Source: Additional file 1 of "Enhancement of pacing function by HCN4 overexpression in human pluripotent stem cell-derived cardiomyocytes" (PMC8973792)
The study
The authors inserted human HCN4, which encodes a channel that produces a pacemaker current, together with EGFP into the AAVS1 locus of human induced pluripotent stem cells (iPSCs). They differentiate the cells into cardiomyocytes and test in vitro what HCN4 overexpression does to their pacing function.

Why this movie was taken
It documents the cardiac differentiation step for the HCN4-overexpressing line. The dense culture is filmed at differentiation day 8. The protocol uses a GSK3 inhibitor (CHIR99021) at day 0 and a Wnt inhibitor (IWP2) at day 3; the step that removes non-cardiomyocytes starts only at day 12, so the culture has not been purified. No drug test is mentioned for this movie. It is a single greyscale view that appears to be transmitted light (the exact mode is not stated), with no fluorescent marker shown. The printed scale bar is 1.0 mm. There is no clock, and the frame interval and playback speed are not stated.

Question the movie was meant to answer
What does the culture from HCN4-overexpressing iPSCs look like at day 8 of cardiac differentiation, and what, if any, activity is seen across the field?

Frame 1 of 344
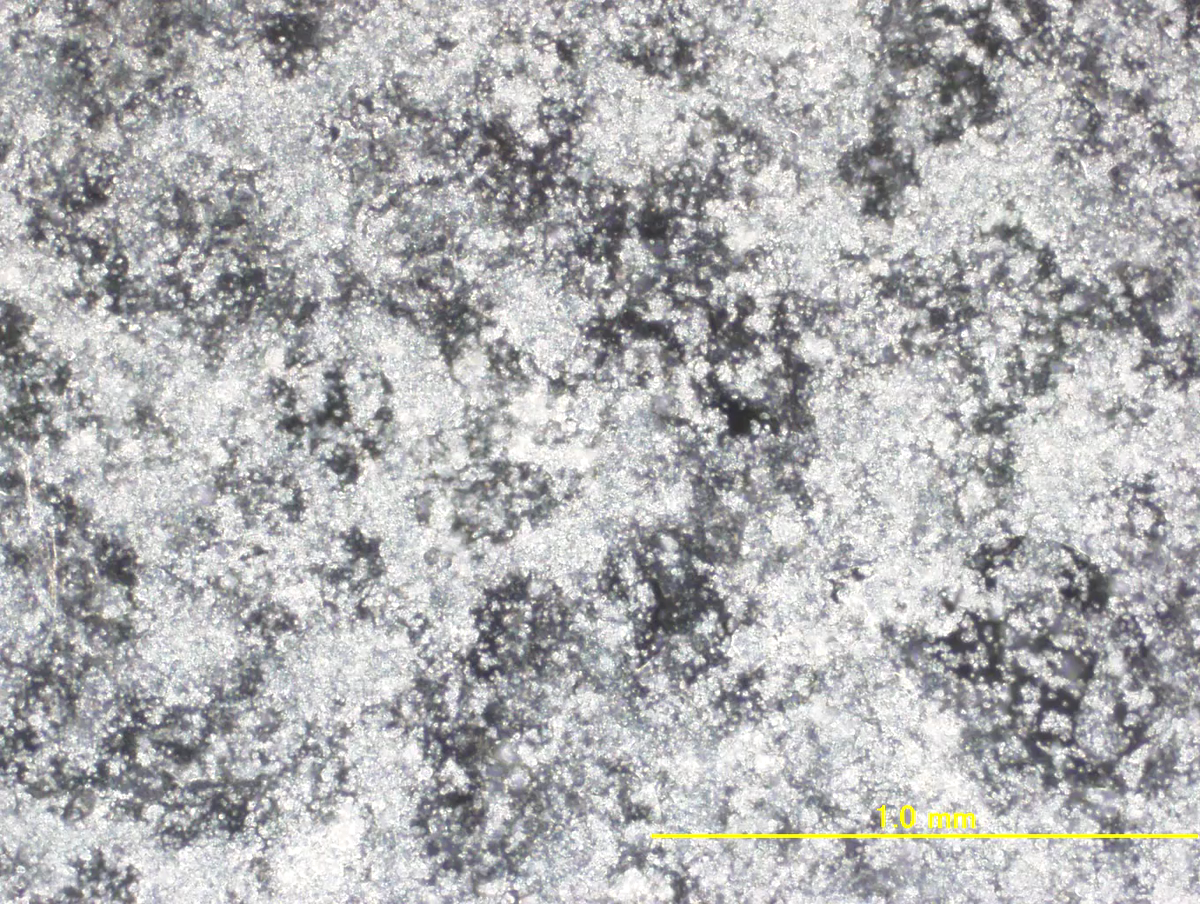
The culture is a crowded, unpurified sheet of human iPSC derivatives, caught eight days into being steered toward heart muscle. CHIR99021 blocked GSK3 to raise Wnt signalling and drive the cells toward mesoderm, then IWP2 cut Wnt secretion to favour cardiac fate. In similar protocols, spontaneous beating often starts at about this age. Early cardiomyocytes depolarise on their own, calcium enters and triggers further release from internal stores, and the sarcomeres shorten; gap junctions pass the excitation between neighbours. The inserted HCN4 should add a cation current that opens on hyperpolarisation and pushes the membrane back toward threshold, so it could favour automaticity, though immature cardiomyocytes can also beat without the transgene.

The cells form thick, pale, granular masses that merge across the millimetre-scale field, broken by darker patches that are probably thinner or sparsely covered. Many small, rounded, refractile bodies crowd the surface; some are probably dying or loosely attached cells, common during this differentiation. Neither cell identity nor HCN4 expression can be read from this unlabelled view, and a single frame cannot reveal contraction. The coming frames will test whether the tissue moves repeatedly, and whether distant regions move together or as separate beating islands.

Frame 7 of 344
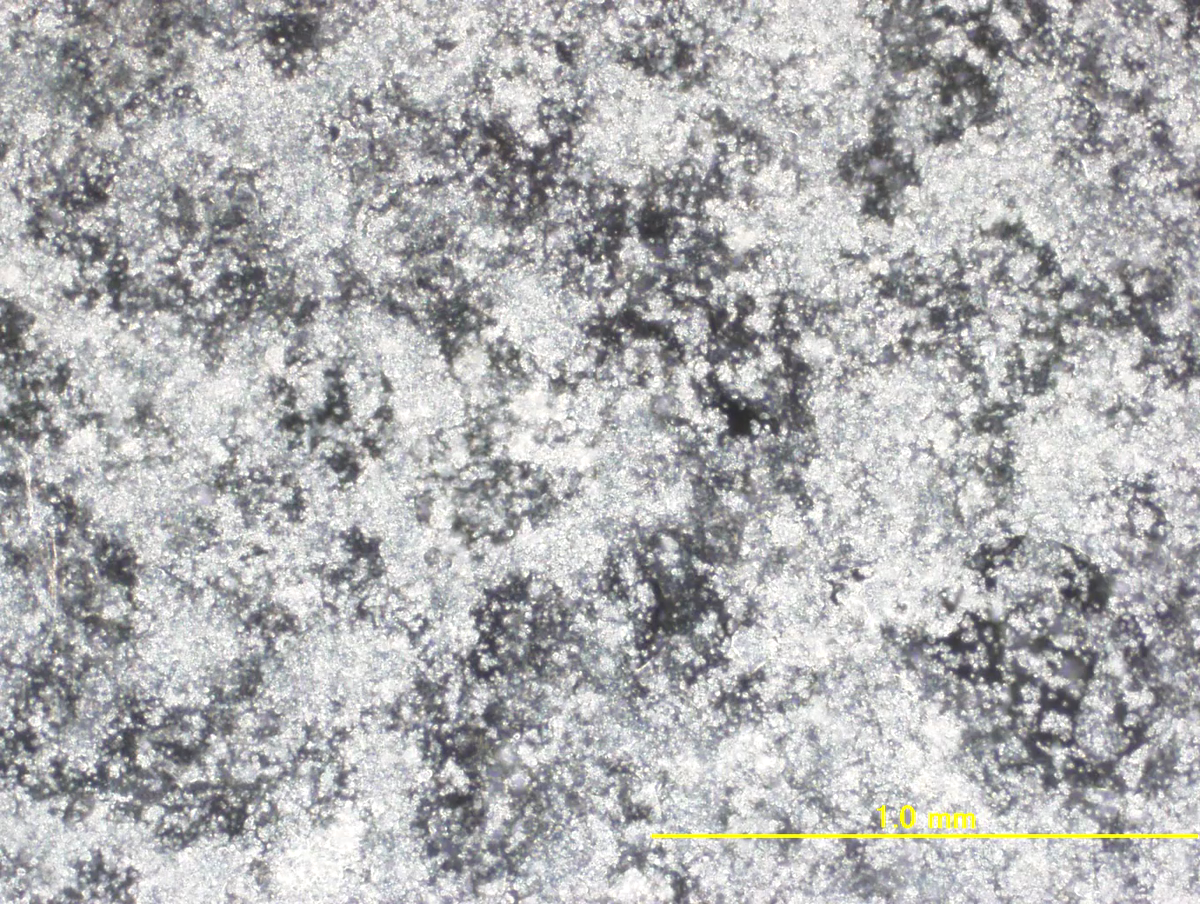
The culture is already moving: cells in the dense masses shift together within these few frames, which probably means cardiomyocytes in or beneath them are changing length. The mass between the pale fibre and the middle of the field is displaced by about 3 µm, and another mass farther along the fibre's side by about 7 µm. The large thin patch far from the fibre and the dark strip at mid-field stay within about half a micrometre, so the whole dish has not simply been nudged.

If this is a beat, calcium has risen in the cytosol, sarcomeres have shortened and the cells attached around them have been dragged along. One displacement cannot yet be told from a relaxation or a passive slide; recoil to the same place is the test. The recording shows only two distinct images over this stretch, so it gives no speed. HCN4 current would act earlier, in bringing the membrane to threshold, and nothing here reports it.

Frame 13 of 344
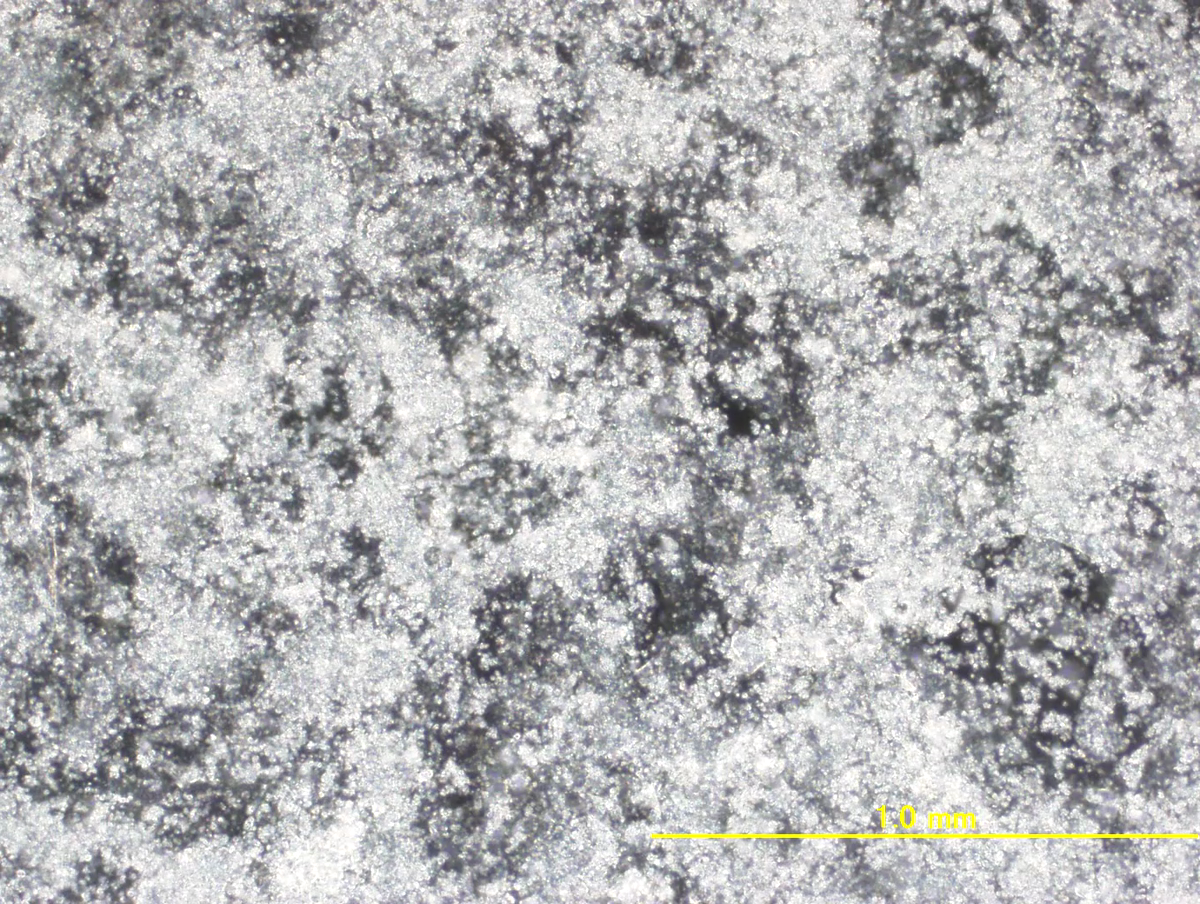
The culture goes on moving, and the mass between the fibre and the middle of the field now stands about 8 µm from where it began. It has moved another 4 to 5 µm in the same direction since frame 7, while the mass farther along the fibre's side has almost stopped. Cells beside the fibre shift by about 2 µm, and cells in the corner farthest from the fibre by about 3 µm, toward the opposite side. The dark mid-field strip and the large thin patch remain still.

Unequal movement between neighbouring regions is what contracting tissue should give: shortening cells gather what is attached to them, stretch other cells and leave firmly held or non-contracting zones in place. A shaken dish would carry every region equally. The regions also seem to be at different points of their movement, so any excitation may not reach them all at once. Whether the cells spring back has still to be seen, and none of this shows how much HCN4 contributes.

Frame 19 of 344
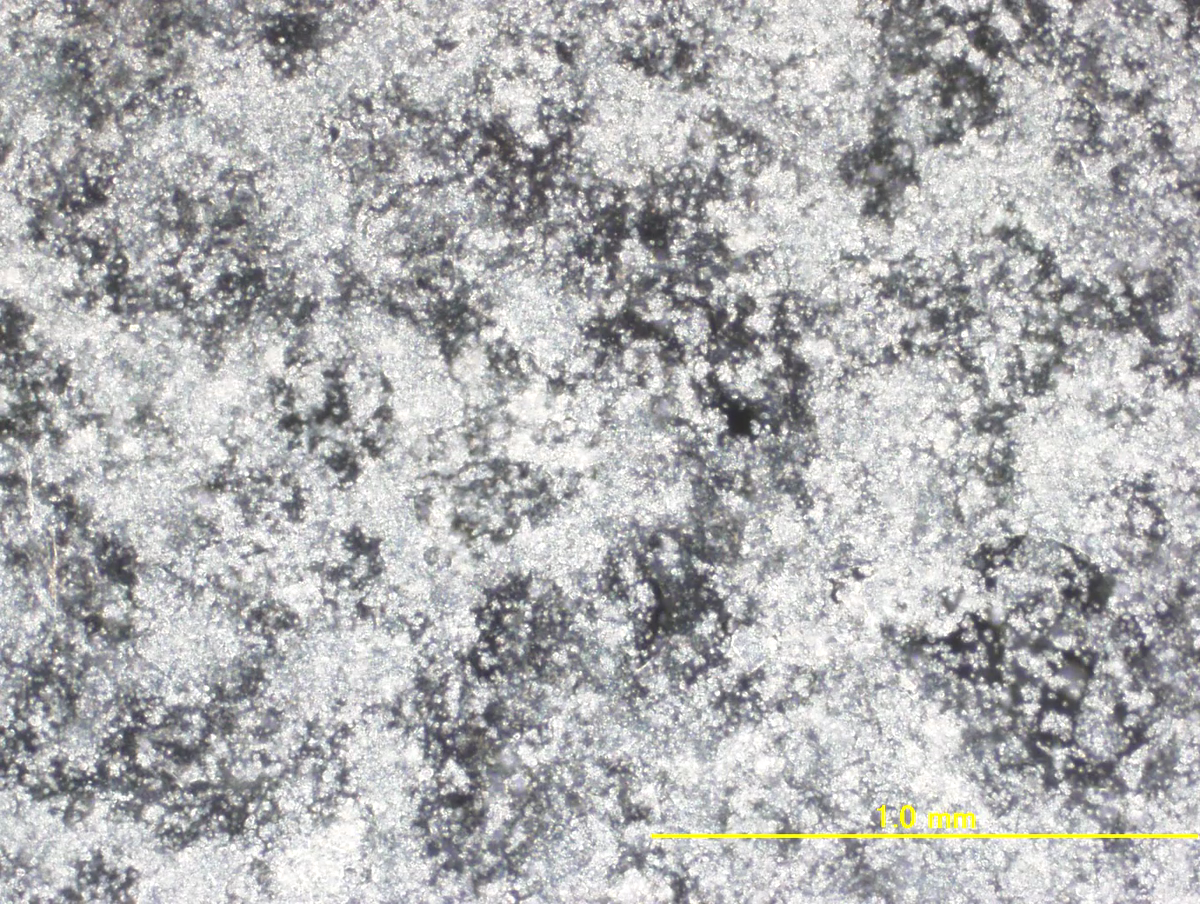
The culture is springing back. The mass between the fibre and the middle of the field has returned by about 5 µm, and the mass farther along the fibre's side by 4 to 5 µm, so the displacement is elastic and not a slide. In a beating sheet this is what follows when calcium is pumped back into stores, cross-bridges release and stretched neighbours pull the cells out again; which end of the movement is peak shortening cannot be told from position alone.

The regions are not in step. Cells in the corner farthest from the fibre have hardly begun to return, and those beside the fibre have recovered only slightly, while the still zones stay still. Either excitation reaches the regions at different times, or they are dragged with different delays through a soft, layered tissue. One pull and recoil makes a beat the simplest reading of these shifts. It does not yet establish a rhythm, and it says nothing about the current that triggered it.

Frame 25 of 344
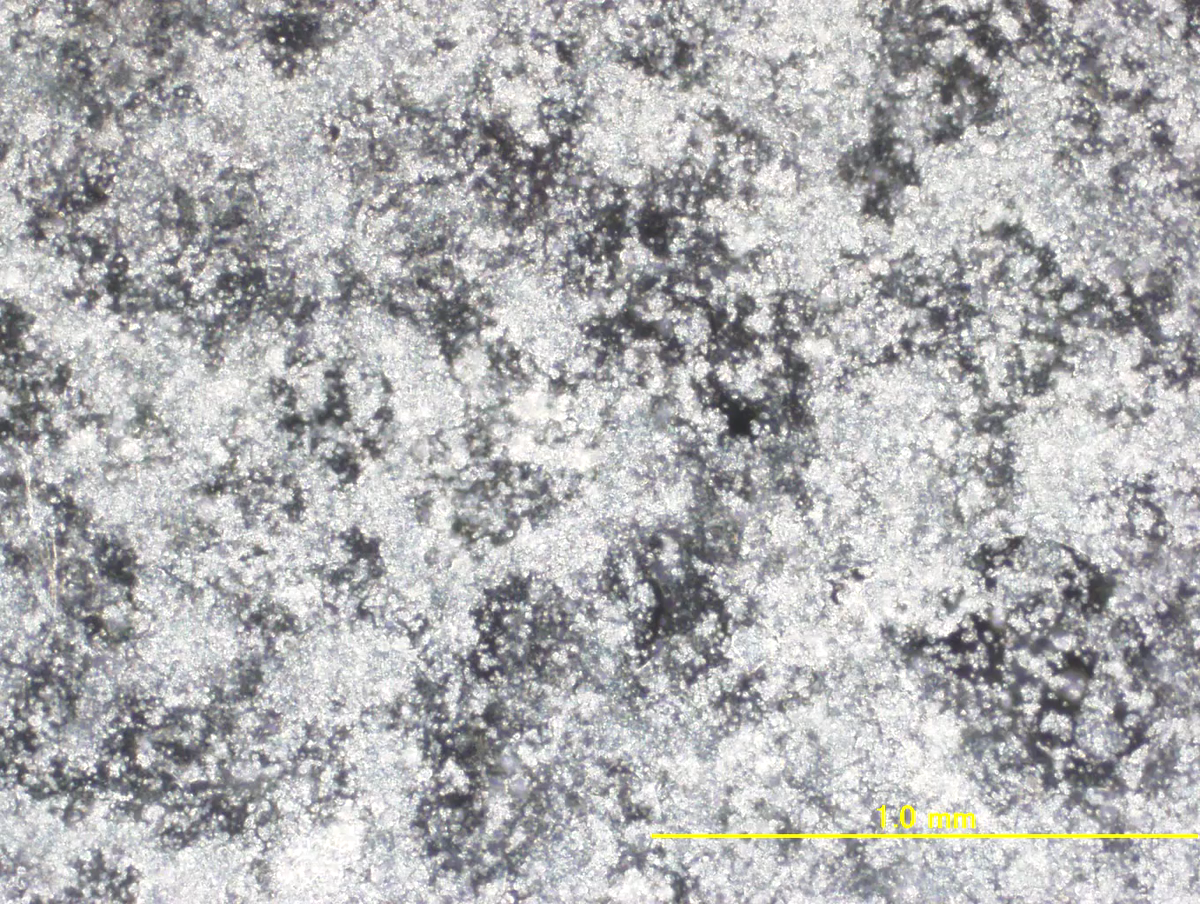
The culture is finishing its first visible cycle of movement. The corner farthest from the fibre, late to recoil, has now returned by 3 to 4 µm to about where it started, and cells beside the fibre have come back by about 2 µm. The mass between the fibre and the middle moves only about 1 µm along its main axis, so it is near the turning point of its swing. The large thin patch and the dark mid-field strip still do not take part.

Movement therefore reaches well-separated masses, but each region turns at its own moment. That is compatible with one excitation spreading slowly through immature gap junctions, or with several pacemakers running at different phases; a single cycle cannot separate them. The still zones probably contain few working cardiomyocytes, or cells fixed too firmly to the dish to move. HCN4 could favour the depolarisation that starts each beat, but its part cannot be read from movement.

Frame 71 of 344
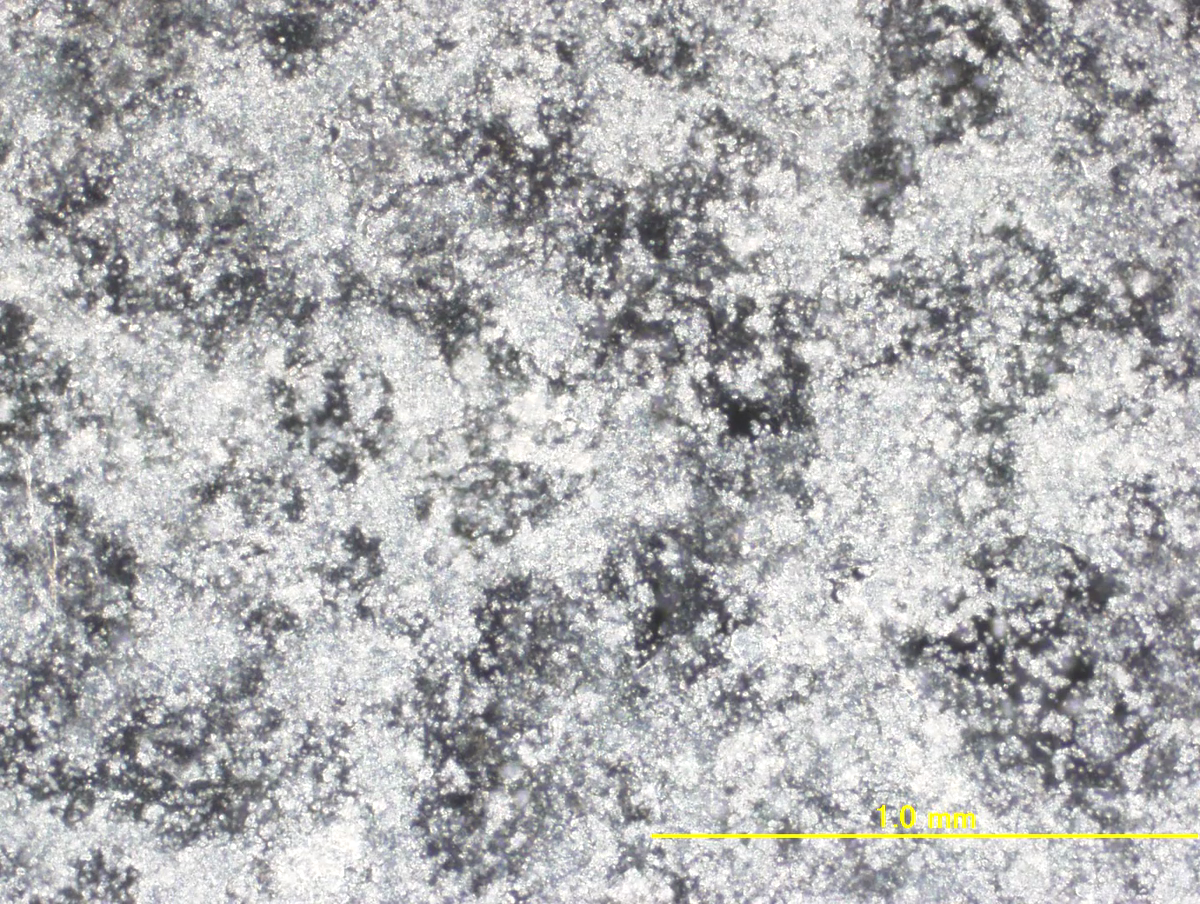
The culture beats on, with probably two further cycles since frame 25. The mass between the fibre and the middle swings out by about 6 to 7 µm near frame 32, comes back, swings out again by frame 60, and at frame 71 is within about 1.5 µm of its frame 25 position. The two frames look alike because they fall at similar points of the cycle, not because the tissue was quiet. Return to nearly the same place shows that the sheet behaves elastically and is not being gathered or torn.

Repetition makes a self-generated rhythm more likely: cells depolarise, admit calcium, shorten, relax and drift back to threshold. The recording stutters in this stretch, so its spacing is not a good measure of regularity. In the large thin patch the rounded bodies move only slowly, without pull and recoil; they are probably loose or dying cells lying over tissue that does not contract. Whether HCN4 or the intrinsic automaticity of young cardiomyocytes sets the rhythm cannot be judged.

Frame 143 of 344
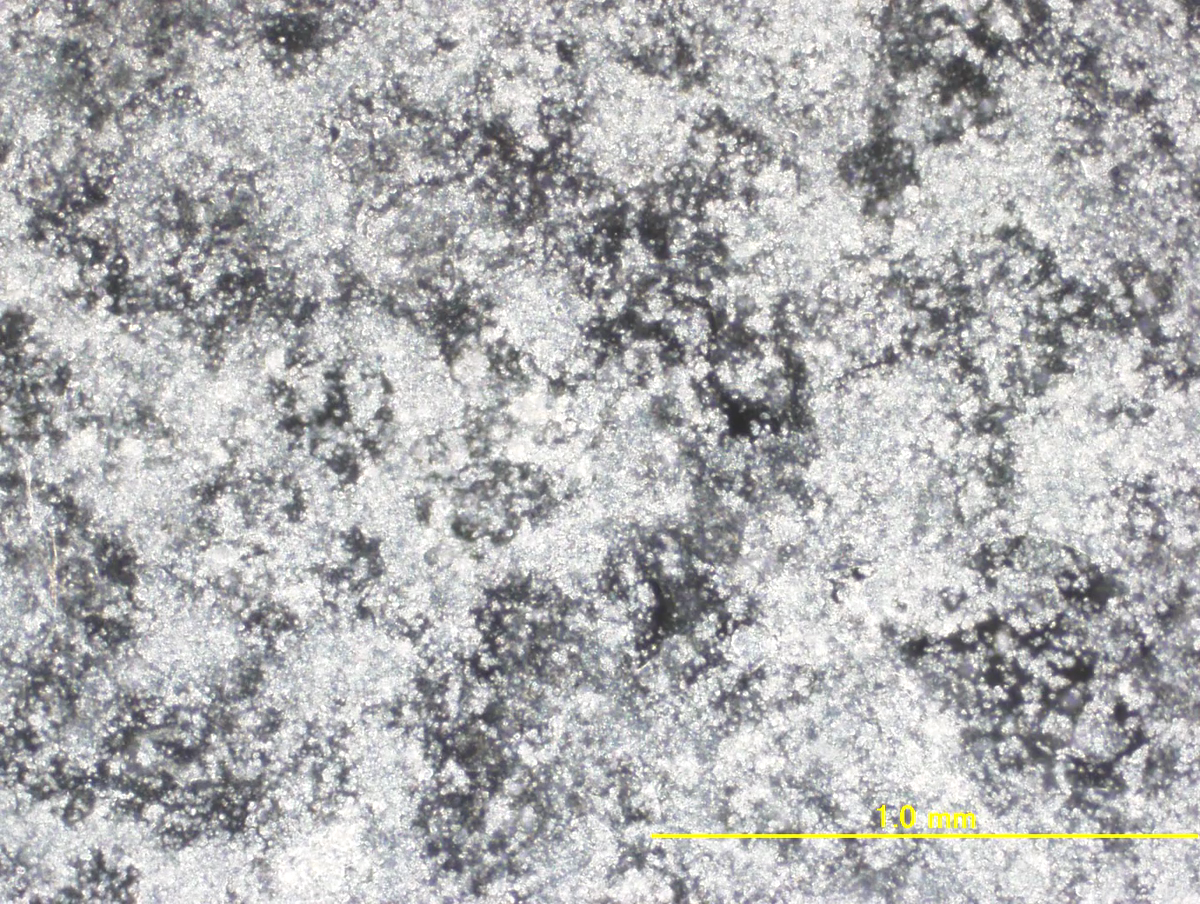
The culture now beats with an even rhythm, completing about three cycles since frame 71, one every 23 to 24 frames. The mass between the fibre and the middle swings through about 8 µm each time, cells beside the fibre through about 3 µm and cells in the far corner through about 5 µm. Frame 143 looks almost like frame 71 because a whole number of cycles separates them. So regular a recurrence fits a stable pacemaker: the membrane drifts to threshold, fires, and calcium entry and clearance drive shortening and relaxation.

The large thin patch behaves differently. Its gaps change because rounded and blurred bodies creep slowly over it, with no return at the beat interval, so its more open look is not a contraction. These bodies are probably loose or dying cells shifted by the medium. The dark mid-field strip stays still too, which speaks against shaking of the whole view. The period fits pacing, but cannot show that HCN4 provides it.

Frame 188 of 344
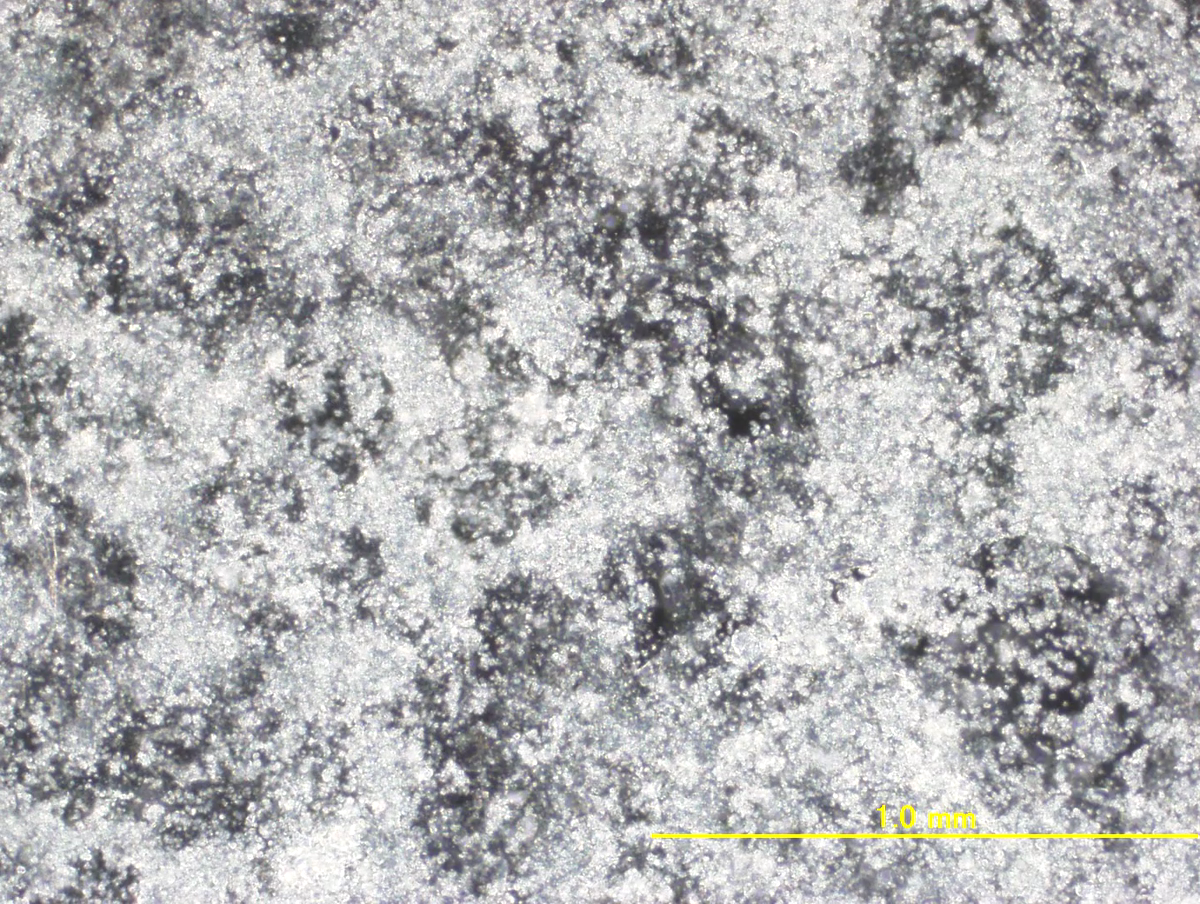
The culture keeps the same rhythm, with about two more cycles since frame 143 at the same spacing and nearly the same strength. The dense masses return to within about 1 µm of their earlier position, so each beat ends with elastic recovery. A swing this constant suggests that calcium is released and cleared to a similar extent every time, without obvious fatigue or alternating strong and weak beats.

Movement is not confined to one place: most of the field shifts and returns, including masses near the fibre and in the corner farthest from it. The exceptions remain the dark mid-field strip and the large thin patch. In that patch a pale, blurred body and some rounded cells have crept over the gaps seen at frame 143, a gradual change spread over the interval and not a relaxation. A shared period across separate masses fits coupling through gap junctions or through the tissue itself; fully independent pacemakers would probably drift apart. HCN4's share remains unknown without a control line.

